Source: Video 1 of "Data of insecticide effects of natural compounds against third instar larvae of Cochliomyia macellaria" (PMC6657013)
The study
The authors test the essential oil of Curcuma longa (turmeric) leaves, called CLLEO, and its major constituent α-phellandrene as candidate biopesticides on third instar larvae (L3) of the blowfly Cochliomyia macellaria, which causes myiasis in livestock. Groups of 20 larvae were put in glass vials on filter paper (12.56 cm2) impregnated with 0.2 mL of test solution in ethanol.

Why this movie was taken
It compares control and oil-exposed larvae under a stereomicroscope. There are four lettered panels: a (top left), ethanol control, 6 h after exposure; b (top right), ethanol control, 24 h; c (bottom left), 1.59 μL/cm2 CLLEO, 6 h; d (bottom right), 1.59 μL/cm2 CLLEO, 24 h. No stain or fluorescent marker is described. Each panel is a separate clip, so the movie does not run from 6 to 24 h. Frame interval, playback speed and scale are not given; no clock or scale bar is seen in the supplied frames. The frames carry only panel letters, so the treatment is assigned from the caption and file order.

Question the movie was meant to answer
How do the appearance and behaviour of the larvae compare between the ethanol and oil groups at each of the two times?

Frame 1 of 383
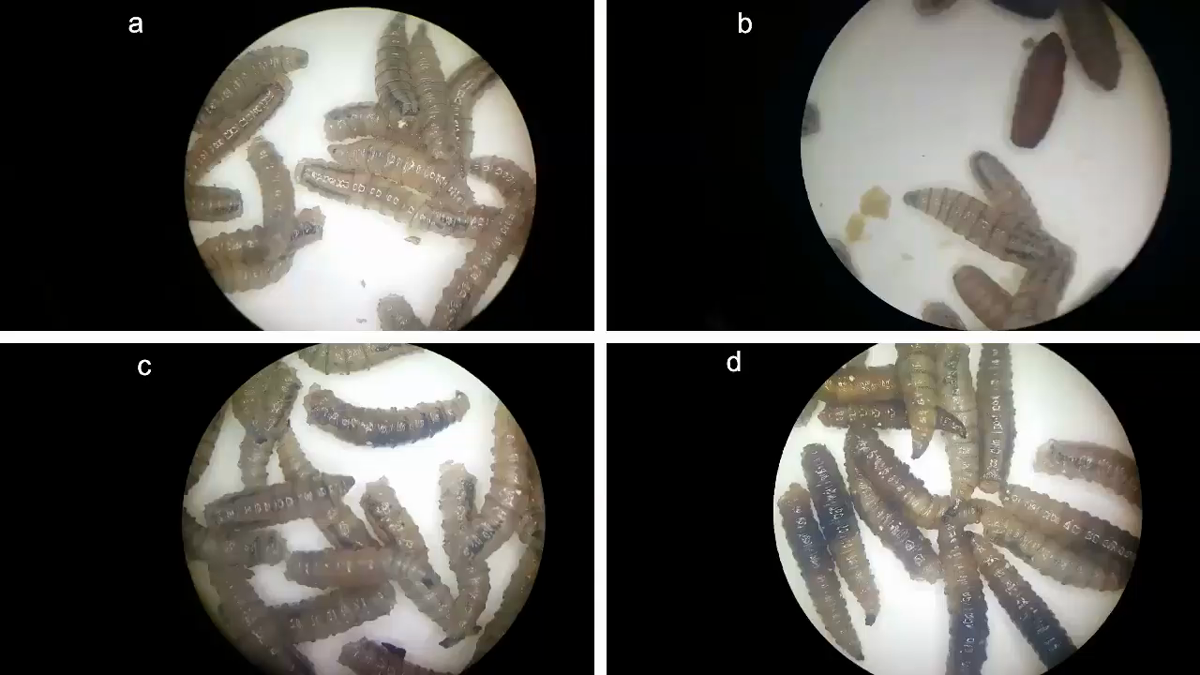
These blowfly maggots move by a hydrostatic skeleton: segmental body-wall muscles squeeze a fluid-filled body, rhythmic motor output from the central nervous system drives waves of contraction, and bands of cuticular spines grip the substrate. In flies generally, mature L3 stop feeding, wander, and then under ecdysone shorten into a barrel whose cuticle hardens and tans into the puparium. The experiment asks whether turmeric-leaf oil disrupts this behaviour and development. Its volatile, lipophilic terpenes probably enter through cuticle and spiracles, and may act on nerve and muscle.

At 6 h, the ethanol controls (a) are segmented, fairly evenly pale larvae clustered together. At 24 h (b), at least one control animal is a smooth, tanned, barrel-shaped body, consistent with a puparium, beside paler animals that still have tapered, segmented larval bodies, so this group seems to be entering pupariation asynchronously. The oil-exposed larvae already show uneven dark areas at 6 h (c), and at 24 h (d) many are extensively darkened yet still long and segmented. That is unlike normal puparial tanning; melanisation or tissue breakdown could explain it, although gut contents and lighting may contribute. A single frame cannot show which animals are moving, so paralysis or death remains untested.

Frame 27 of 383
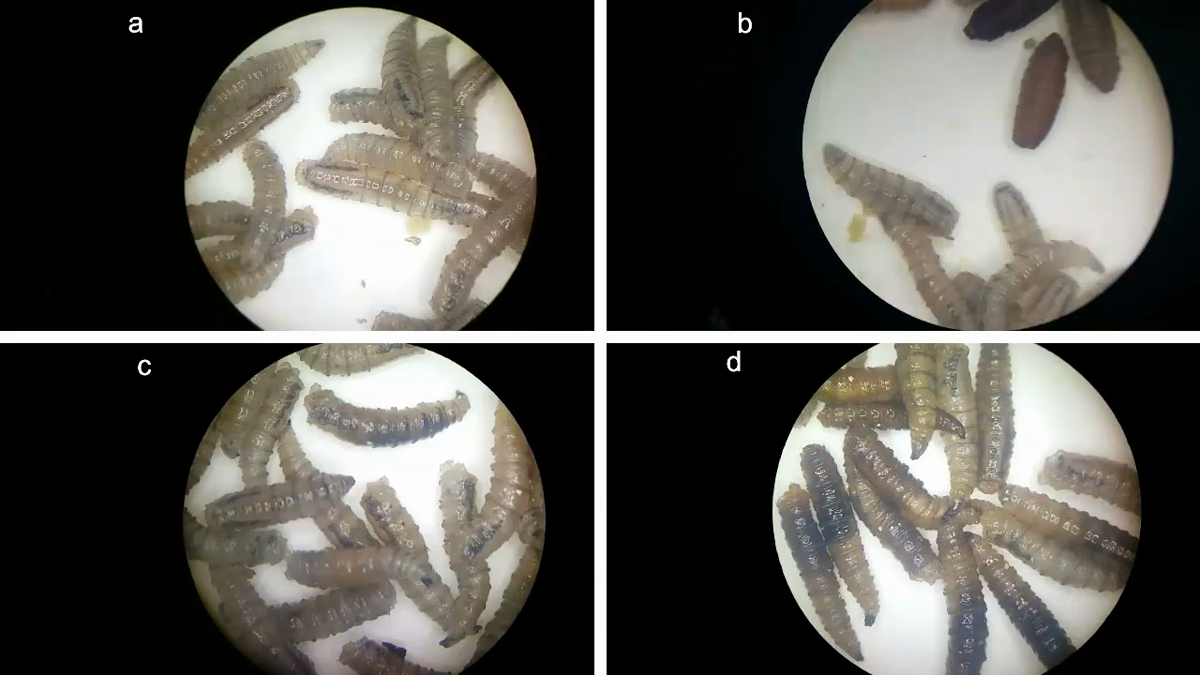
The pale 24 h control larvae are still crawling, so their central motor circuits, muscles and hydrostatic skeleton are working. One in b thrusts its narrow head forward, shortens as the rear follows, then extends again and moves away from its neighbours, while other larvae probe and bend beneath it. In maggots generally, mouth hooks anchor the front during this cycle; the dark head tip is probably the mouthpart skeleton. The tanned barrel beside them does not change shape, as expected of a puparium whose cuticle has hardened, and a nearly black body moves further into view nearby, supporting asynchronous pupariation. At 6 h, controls (a) also extend and bend.

Most oil-exposed larvae at both times keep their posture, consistent with strong motor depression or death. Yet the oil has not silenced all of them. In c, a larva at the upper edge swings its narrow, dark-tipped front off the back of a still neighbour and bends it out over the paper. In d, one pale larva at the edge rears its blunt end away from its neighbours, curves into an arc and lowers it again. No active neighbour is seen to push either animal, so both probably still have working muscle, and the effect is not uniform.

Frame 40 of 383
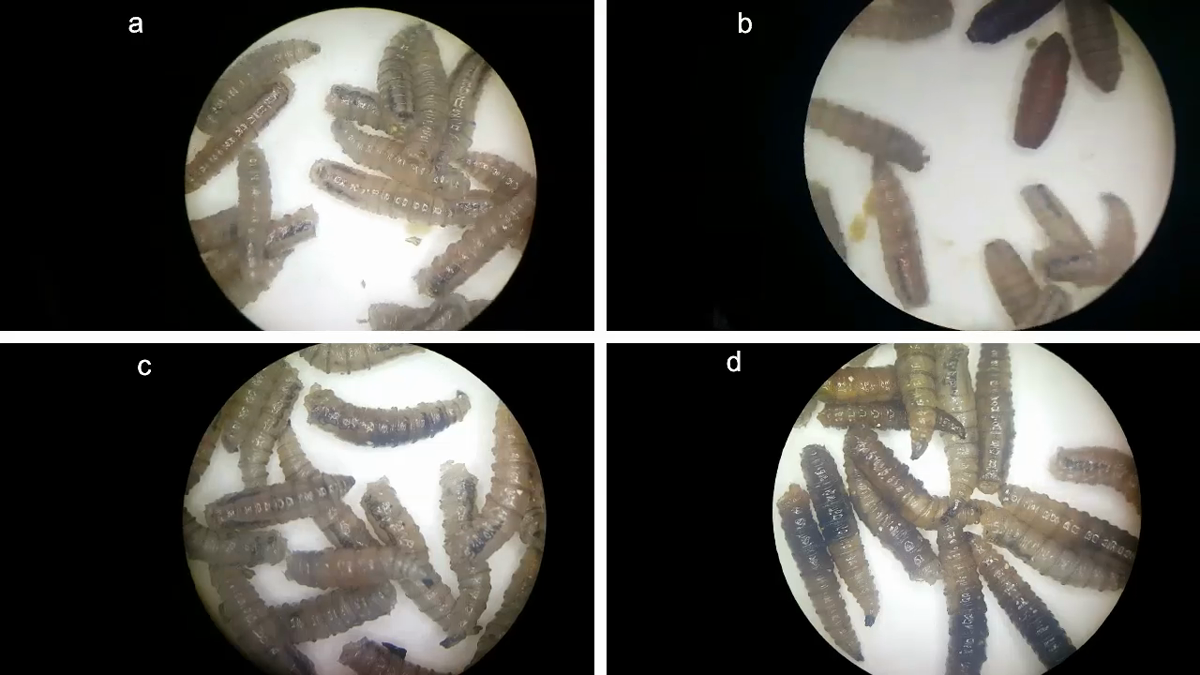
The 24 h ethanol larvae can still combine forward crawling with steering. The leading larva in b carries its narrow head out of view as its blunt rear follows. The larva behind it first draws up its rear, becoming short and stout, then pushes out a slender front end: contraction followed by hydrostatic re-extension within one stride. In the nearby group, another swings its narrow front through a wide arc and curls it. In Drosophila larvae, such bends come from stronger contraction of the front segments on one side and precede a new heading [PMC3156121]. The tanned barrel stays rigid beside them. At 6 h, a control in a straightens and others slide over one another.

In c, the upper-edge larva makes only a small shift of its dark-tipped front while every other larva holds posture, so its activity is weak and intermittent. In d, only the pale larva near the edge changes angle and edges outward while its darkened neighbours stay fixed. Stillness in the rest cannot separate paralysis from death.

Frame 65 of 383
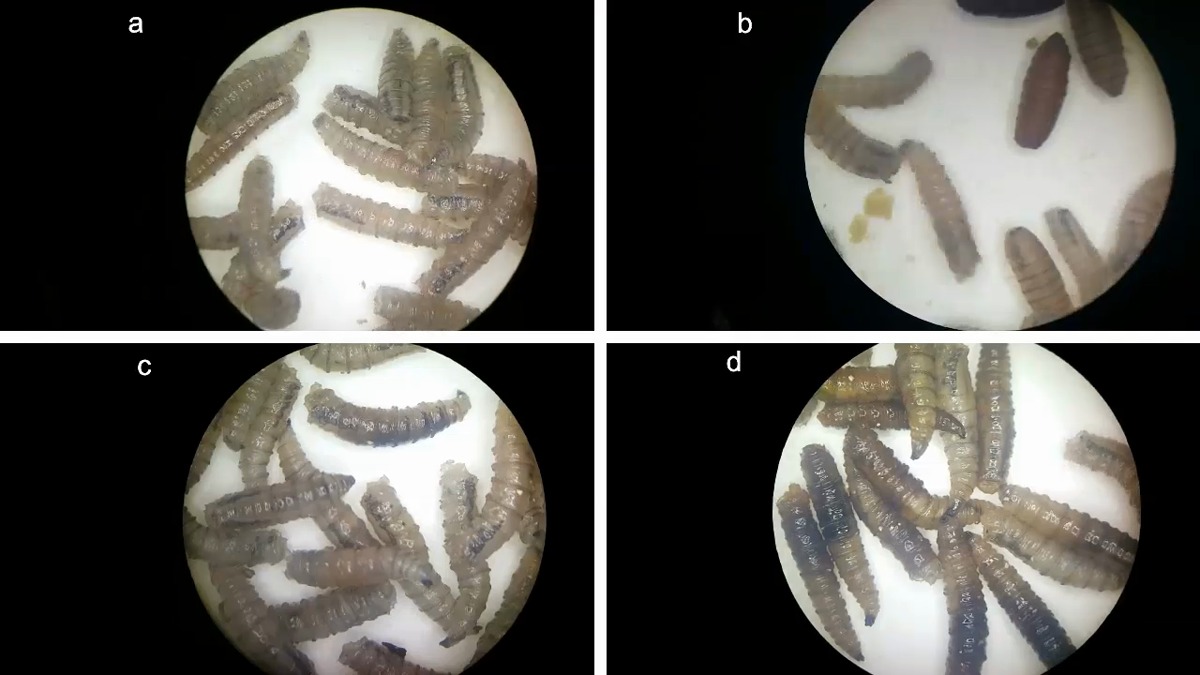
The 24 h ethanol larvae keep cycling between sampling and forward strides. In b, the curled larva unbends, drives its tapered front outward, then draws its blunt rear after it and crawls almost out of view. This fits a switch from one-sided contraction to segment-by-segment peristalsis. A second larva shortens, bends and re-extends with its narrow front against a neighbour's blunt rear, probably exploring by touch and chemical cues, while that neighbour withdraws. The tanned barrel holds shape and position. The darker body nearby turns and shifts late without crawling strides; if it is a puparium, an active larva probably pushed it. At 6 h, controls in a also stretch and slide through their cluster.

In c, the upper-edge larva slowly draws in and turns its dark-tipped front beside its neighbour, a small movement that the other larvae do not share. Nearly all in d stay fixed. The pale larva at d's edge shortens in view and curves its body away from its neighbours, which fits its own muscles bending it, although part of the animal is out of sight.

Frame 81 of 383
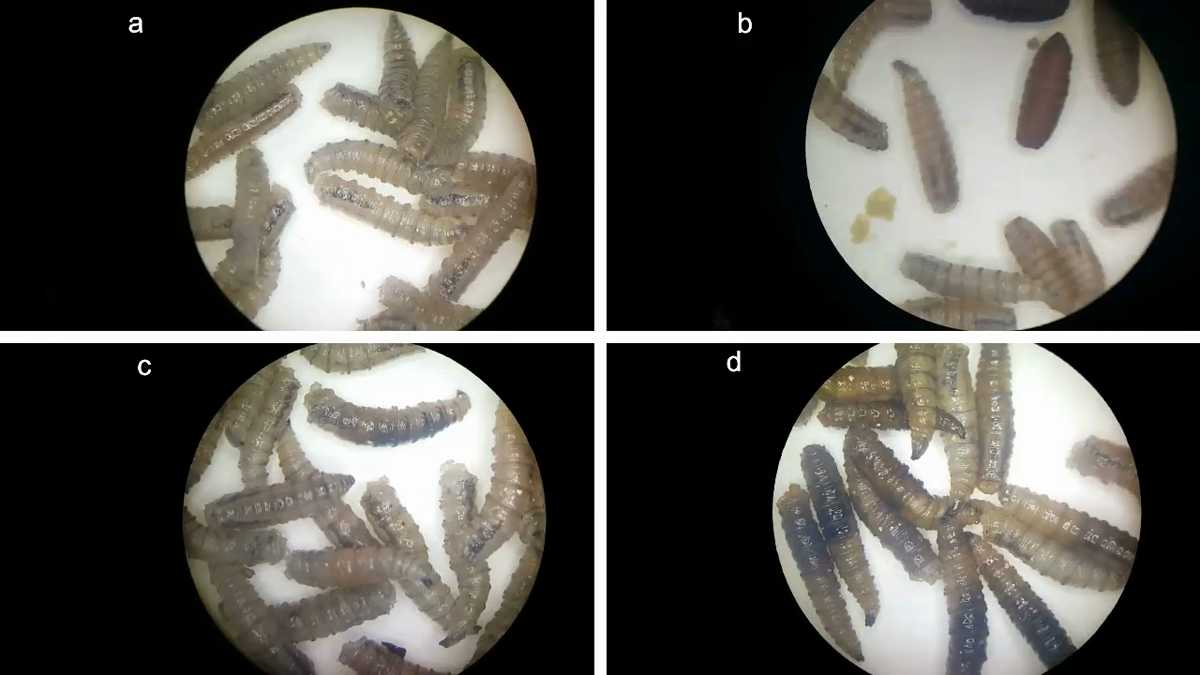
The 24 h ethanol larvae show that their locomotor system can also rotate the body between strides. In b, the larva that had been probing its neighbour's rear lifts away, narrows and stretches its head, then bends into an S and turns partly about its long axis. Paired lengthwise lines come into view at its rear, probably tracheal trunks seen through thin cuticle. It shortens, thrusts out a sharply tapered front and draws its blunt rear after it. Such turning needs uneven left-right muscle activity layered on peristalsis. Another larva curls into an arc, and two more crawl into view below. The tanned barrel stays rigid; the darker body nearby shifts slightly, still without strides. At 6 h, controls in a arch and extend.

In c, the upper-edge larva only inches its dark-tipped front back, and the darkened larvae in d hold their postures. The pale one at d's edge tilts slightly again. Sustained stillness of almost all oil-exposed larvae beside active controls strengthens the case for motor failure, but in the still animals paralysis and death remain indistinguishable.

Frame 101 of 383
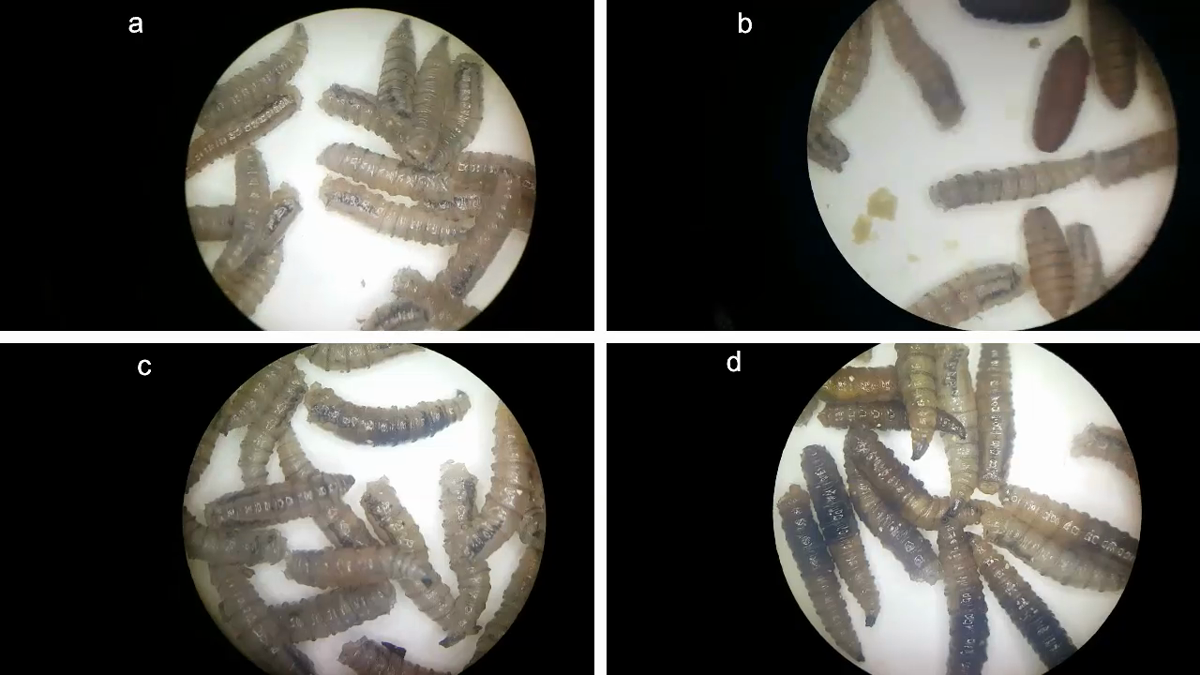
The 24 h ethanol larvae are still crawling forcefully enough to displace neighbours that are probably pupariating. In b, the larva that had been turning draws up its rear and crawls away. Another, apparently the one that had been wedged in the lower group, reaches open ground quickly, bends its narrow front against the tanned barrel, then straightens into a long, thin reach to a neighbour's rear. That lengthening fits muscles squeezing fluid at nearly constant volume. The barrel shifts at this contact without changing shape, supporting passive displacement of a rigid puparium. The larva's departure exposes a stout, light-brown body tapered at both ends and still ringed by segments, probably early in pupariation and between the pale larvae and the tanned barrel. At 6 h, an arched control in a straightens as others slide and bend.

In c, the upper-edge larva shortens, lifts its dark-tipped front clear of its neighbour and points it sharply outward, a one-sided bend that shows nerve and muscle still working 6 h into exposure. The rest stay still. In d, only the pale edge larva moves, arching and drawing outward; the darkened larvae do not.

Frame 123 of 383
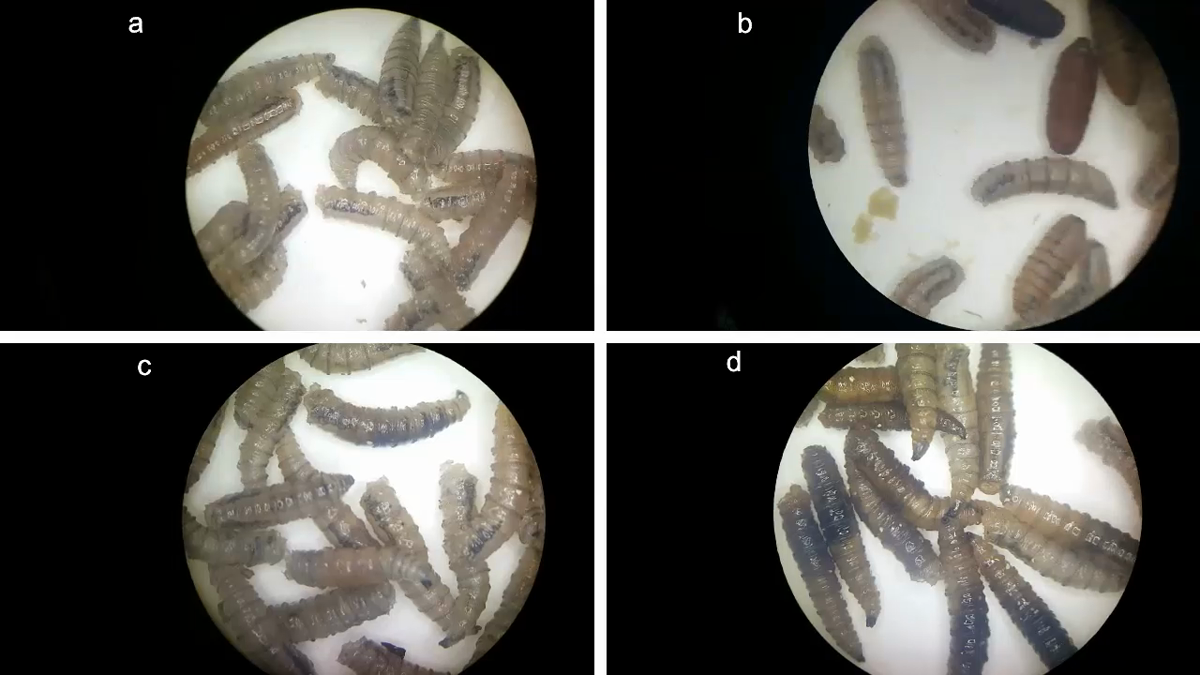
The 24 h ethanol larvae keep switching between sampling and crawling. In b, the central larva keeps its narrow front at its neighbour's rear while it shortens, broadens and re-extends, then breaks contact and bends into an arc as the neighbour moves off. Another curls at the edge of the group, pushes out a slender, dark-tipped head and draws its rear into open ground, showing the paired lines, probably tracheal trunks, at its blunt end. The light-brown, segmented body pivots late, without crawling or obvious reshaping, as a larva moves beside it. That fits passive displacement during early pupariation, though it does not prove immobility. The barrel shifts only slightly. At 6 h, a control in a reaches across to the cluster and another folds into a tight arch.

In c, the upper-edge larva stretches its pointed front out to the edge of the group, then sweeps it back and draws it short against its neighbour: extension, retraction and steering, though without forward progress. The others hold posture. In d, the pale edge larva swings to a new angle while the darkened larvae stay still.

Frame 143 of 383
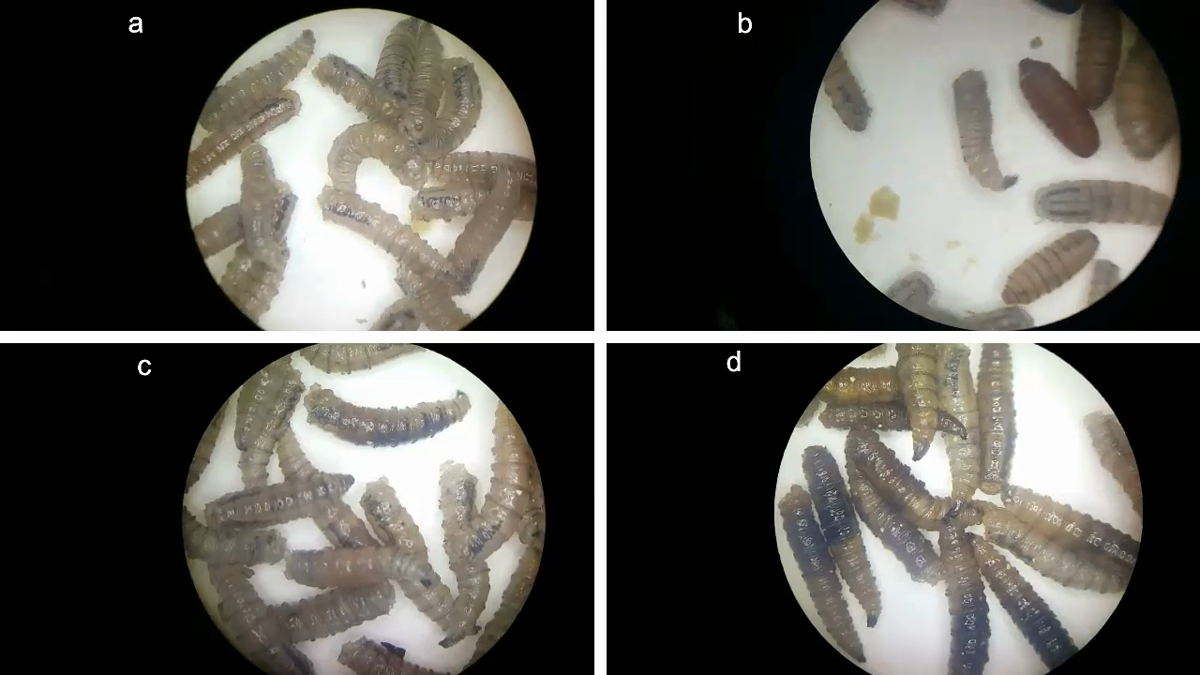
The 24 h ethanol larvae still choose direction by steering before they stride. In b, the larva in open ground curls its dark-tipped head to one side, withdraws and blunts it, re-extends to a fine point, then hooks it to the opposite side while its whole body shifts across the paper. This left-right casting fits alternating one-sided contraction, probably while sampling touch and odour. The arched larva straightens, rolls so that its paired lines face up, and crawls off with its rear trailing.

The tanned barrel swings abruptly but stays rigid, and the light-brown body pivots as its neighbour pulls away, so passive displacement remains likely. Other stout brown bodies, at least one still ringed, are now clearer nearby, supporting staggered pupariation. At 6 h, a control in a withdraws its reaching front from the cluster.

In c, the upper-edge larva hooks its dark tip outward, then lengthens and lays its front along its neighbour's flank, again a muscle-driven change of shape. In d, the pale edge larva bends and turns on its long axis, and a second body, mostly hidden at the opposite edge, draws back. The darkened larvae stay still.

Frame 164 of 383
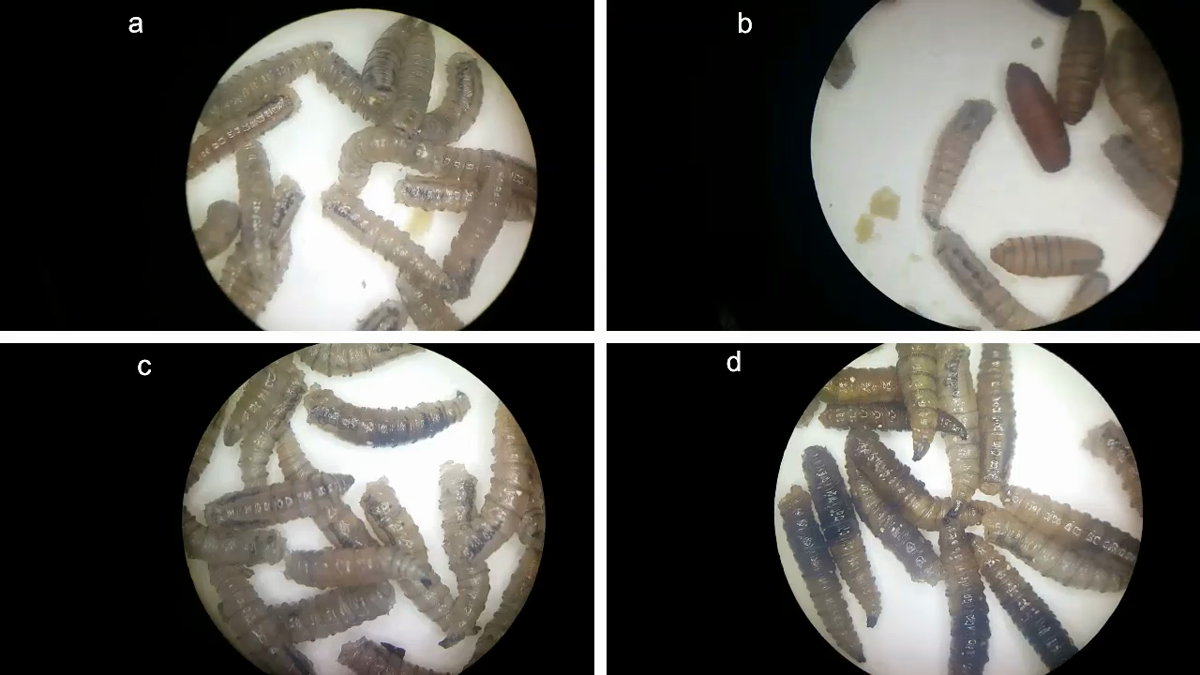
The 24 h ethanol larvae still turn steering into forward strides. In b, the larva in open ground swings its hooked head back across and bends its front the other way. It then draws up its rear, becoming short and broad, and thrusts out a thin front until its dark head tip meets the rear of another larva. This contact suggests touch or odour guidance, but chance is possible. The other larva's blunt rear, with paired lines, had swept in quickly across the paper, and its body had pressed against the light-brown ringed one. That body pivots while keeping its stout shape, and the tanned barrel turns beside the striding larva, again fitting passive displacement of pupariating animals. At 6 h, a control in a stretches its front back to the cluster, while another draws in to a rounded end.

In c, the upper-edge larva keeps moving, shortening its front and swinging it outward from its neighbour, so residual activity at 6 h is supported again. In d, the pale edge larva curls its blunt end and turns on its long axis, exposing another face, while its neighbours stay fixed. Twisting and bending of this kind fit its own muscles better than a simple push.

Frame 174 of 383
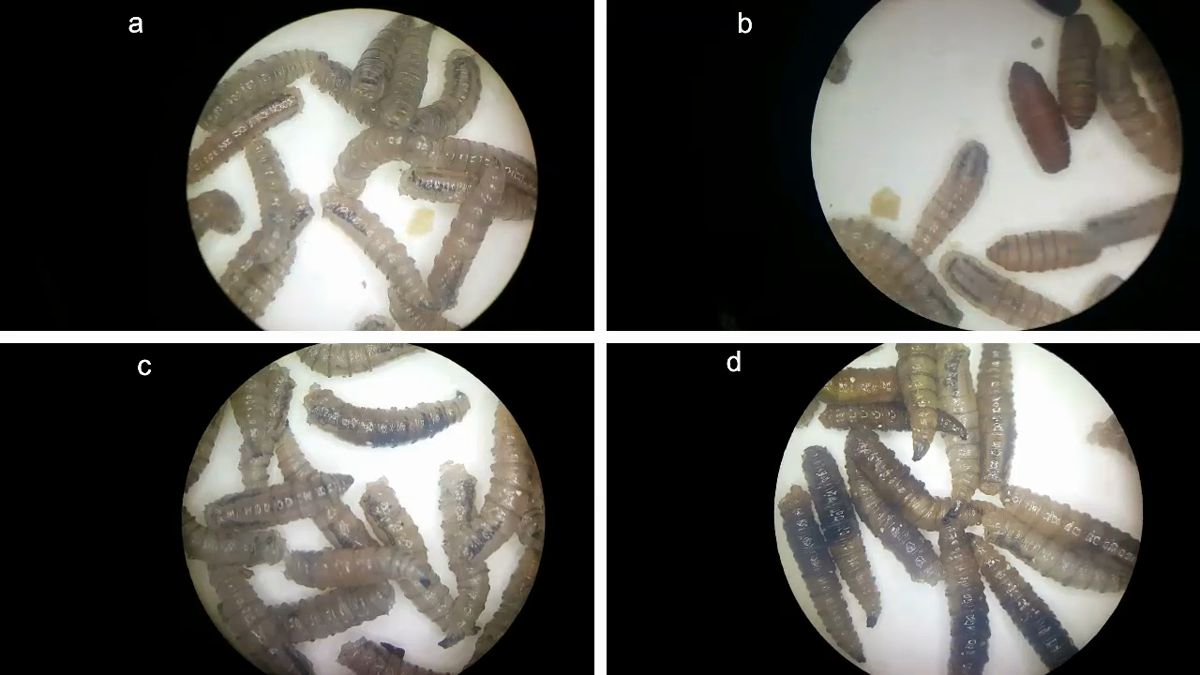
The 24 h ethanol larvae can break off one contact and choose a new heading. In b, the open-ground larva pulls its dark-tipped head back from its neighbour's rear, becomes blunt and broad, then re-extends to a fine point in a different direction. Its rear follows as its front meets a large larva crawling in from the edge. This is a quick stop, withdraw and redirect sequence, probably guided by touch or odour. Another larva swings its blunt rear inward until it lies against the light-brown ringed body, which only tilts slightly and keeps its stout shape, so it still looks immobile and early in pupariation. At 6 h, a control in a extends its tip to a neighbour while others shift.

In c, the upper-edge larva sweeps its front inward until it lies across its neighbour's back, and the neighbour's end shifts with it, apparently carried. This wide, quick swing is clear motor activity, while the rest hold posture. In d, the pale edge larva arches and slips further out of view, and the darkened ones remain still.

